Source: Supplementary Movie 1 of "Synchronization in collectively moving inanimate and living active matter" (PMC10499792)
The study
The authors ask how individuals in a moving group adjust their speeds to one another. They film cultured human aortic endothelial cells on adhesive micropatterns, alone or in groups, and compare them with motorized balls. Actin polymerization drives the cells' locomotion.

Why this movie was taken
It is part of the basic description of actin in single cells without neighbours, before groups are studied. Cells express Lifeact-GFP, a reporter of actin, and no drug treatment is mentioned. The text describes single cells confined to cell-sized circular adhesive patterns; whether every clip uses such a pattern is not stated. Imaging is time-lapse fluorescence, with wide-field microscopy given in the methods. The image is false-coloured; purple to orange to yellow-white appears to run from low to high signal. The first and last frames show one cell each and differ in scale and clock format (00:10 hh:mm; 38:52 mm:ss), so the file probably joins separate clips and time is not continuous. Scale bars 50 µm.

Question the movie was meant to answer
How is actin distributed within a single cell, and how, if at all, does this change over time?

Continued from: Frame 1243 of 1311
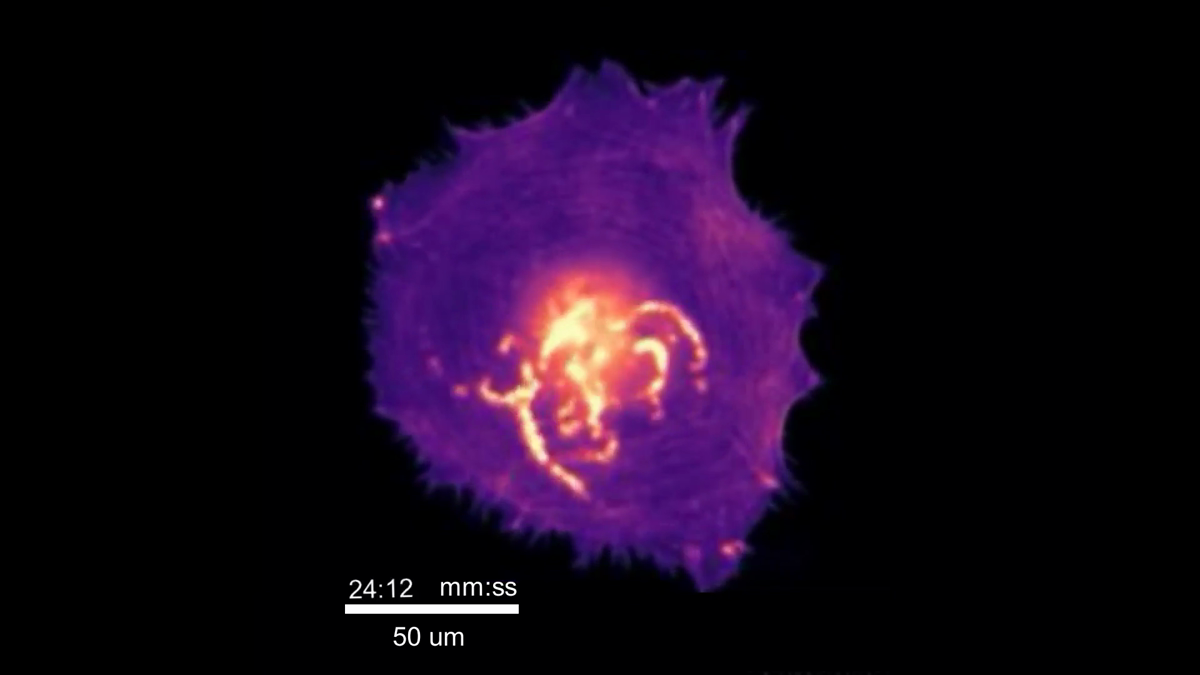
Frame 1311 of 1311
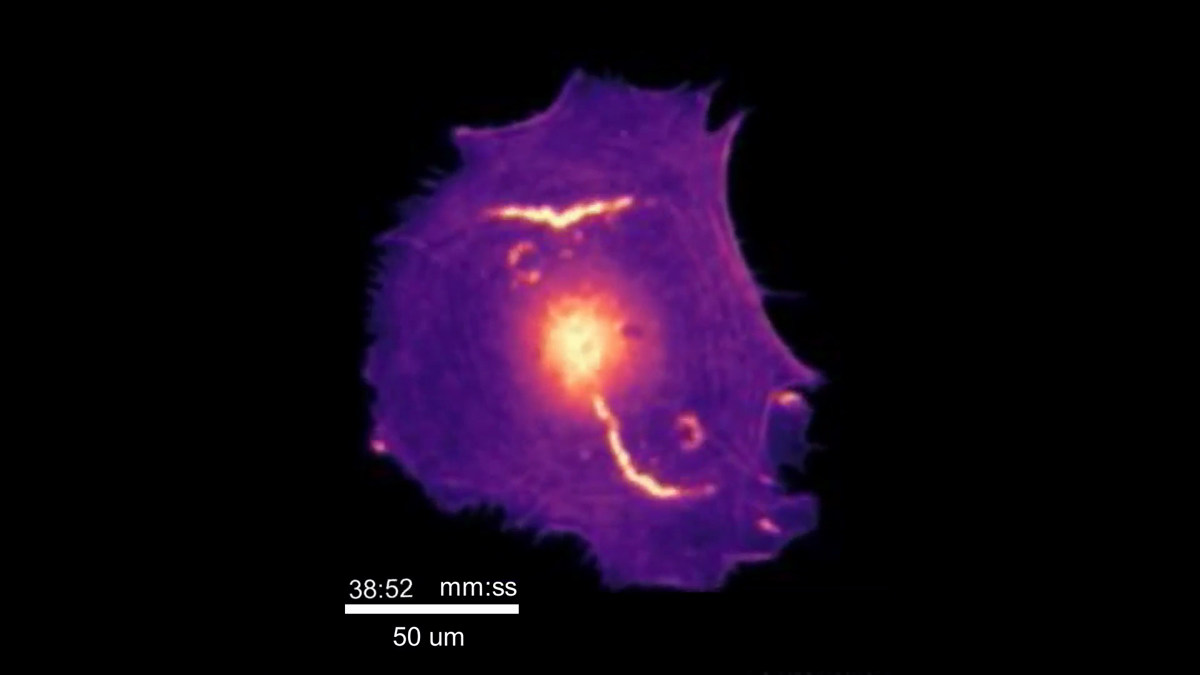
The cell's waves resolve two collisions as an excitable system should: meeting fronts extinguish where they touch, and their outer arms fuse. The Y-shaped junction at 24:12 loses its stem by about 25:30, leaving the fused arms as a short front that moves on toward the lower left margin, while small rings open beside and behind it. A cleaner case comes later. One front spreads from the left flank and another forms from small loops beside the upper right of the cell body; by 35:32 their inner ends run side by side, by 36:12 they join into a Y, and by 37:32 the stem is gone, leaving one shallow V that travels outward at about 2-3 µm/min. Neither front passes through the other, supporting inhibition or depletion behind each; colliding dorsal ruffles in fibroblasts likewise annihilate where they meet and merge elsewhere (PMC4289068).

The right-hand arc curls into a hook by 30:12 and coils through most of a turn by 32:52. Its inner end then fades, leaving a front that sweeps toward the lower margin, so a curled end need not become a lasting spiral. Small rings open behind both final fronts, as though recovered cytoplasm fires again.

An actin-rimmed lobe fills part of the right bay after a front nears it, perhaps triggered by it, while the upper right flank becomes one long concave edge, probably under tension. Across the three clips, lone cells keep redistributing their actin rather than holding one front.

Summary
Lone endothelial cells keep rebuilding their actin as travelling waves. Filaments probably assemble ahead and disassemble behind, with temporary inhibition delaying refiring.

- "Internal Waves" clip (00:10–39:10 hh:mm): Dense, dotted clusters circle the periphery at about 10-13 µm/h, mostly in one rotational sense. One can be followed from about 13 h to the end, more than a full circuit, thinning and regrowing on the way. Some split or run the opposite way, and at about 08:10 two that meet head-on fuse. The central actin and the cell itself stay in place.
- "Spiral Waves" clip (58 min): The cell runs a rotating spiral twice, from about 07:00 to 18:00 and from about 37:00 to 46:00, in the same sense and with a period near 6 minutes each time. Its waves spread at 4-7 µm/min. The margin retracts strongly by 21:00 and 48:00, and the cell re-spreads each time.
- "Complex Waves" clip (to 38:52 mm:ss): Several thin fronts move at 2-3 µm/min. Two pairs collide, at about 24:00 and 36:00; each time the touching parts vanish and the outer arms fuse.

The file also opens with a "Boundary Waves" clip of another cell, not covered by the notes, in which protruding lobes and actin-rich edge segments travel round the margin in one sense while the actin-rich centre stays put.

Dense actin sometimes accompanies protrusion, but edges also advance without it, and tension probably shapes the concave flanks.

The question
The movie answers this clearly for these cells. Each concentrates actin unevenly, in a central signal plus local patches, arcs or rims, and the layout changes continually, as propagating waves rather than one lasting front. Frames 463-697 show circling patches, 821-1013 show the spiral forming, collapsing and restarting, and 1137-1311 show several fronts colliding.

The answer is partial on mechanism and generality. Lifeact-GFP does not distinguish polymerization from transport, and wide-field imaging mixes true central actin with cell thickness. A few selected clips cannot say how common each pattern is, whether one cell switches between patterns, or what sets them.

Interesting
1. Two wave speeds. The "Internal Waves" cell's dotted clusters travel more than tenfold slower than the thin fronts of the spiral and complex cells. They could be podosome rosettes, which endothelial cells can form (PMC5765046), with different assembly machinery. I am moderately sure they differ, but sparse sampling could hide fast waves. Image one cell at both intervals with Tks5 or vinculin markers, and inhibit Arp2/3 or formins.

2. Contraction interrupts the spiral. The second cell retracts twice, about 27 minutes apart, and each time its 6-minute spiral gives way to a compact bright centre. Rho-myosin pulses might reset the waves, or light may provoke contraction. The association is visible, but the cause is uncertain. Film a RhoA or myosin reporter at lower light, and try blebbistatin.

3. Which surface carries the thin waves. In fibroblasts, circular dorsal ruffles also spiral, once in 5-10 minutes, and annihilate where they collide (PMC4289068), so these fronts, and the small rings opening behind them, could be dorsal ruffles forming macropinosomes rather than basal waves. I am unsure which. TIRF with confocal sections would locate the surface, and fluorescent dextran would test uptake.

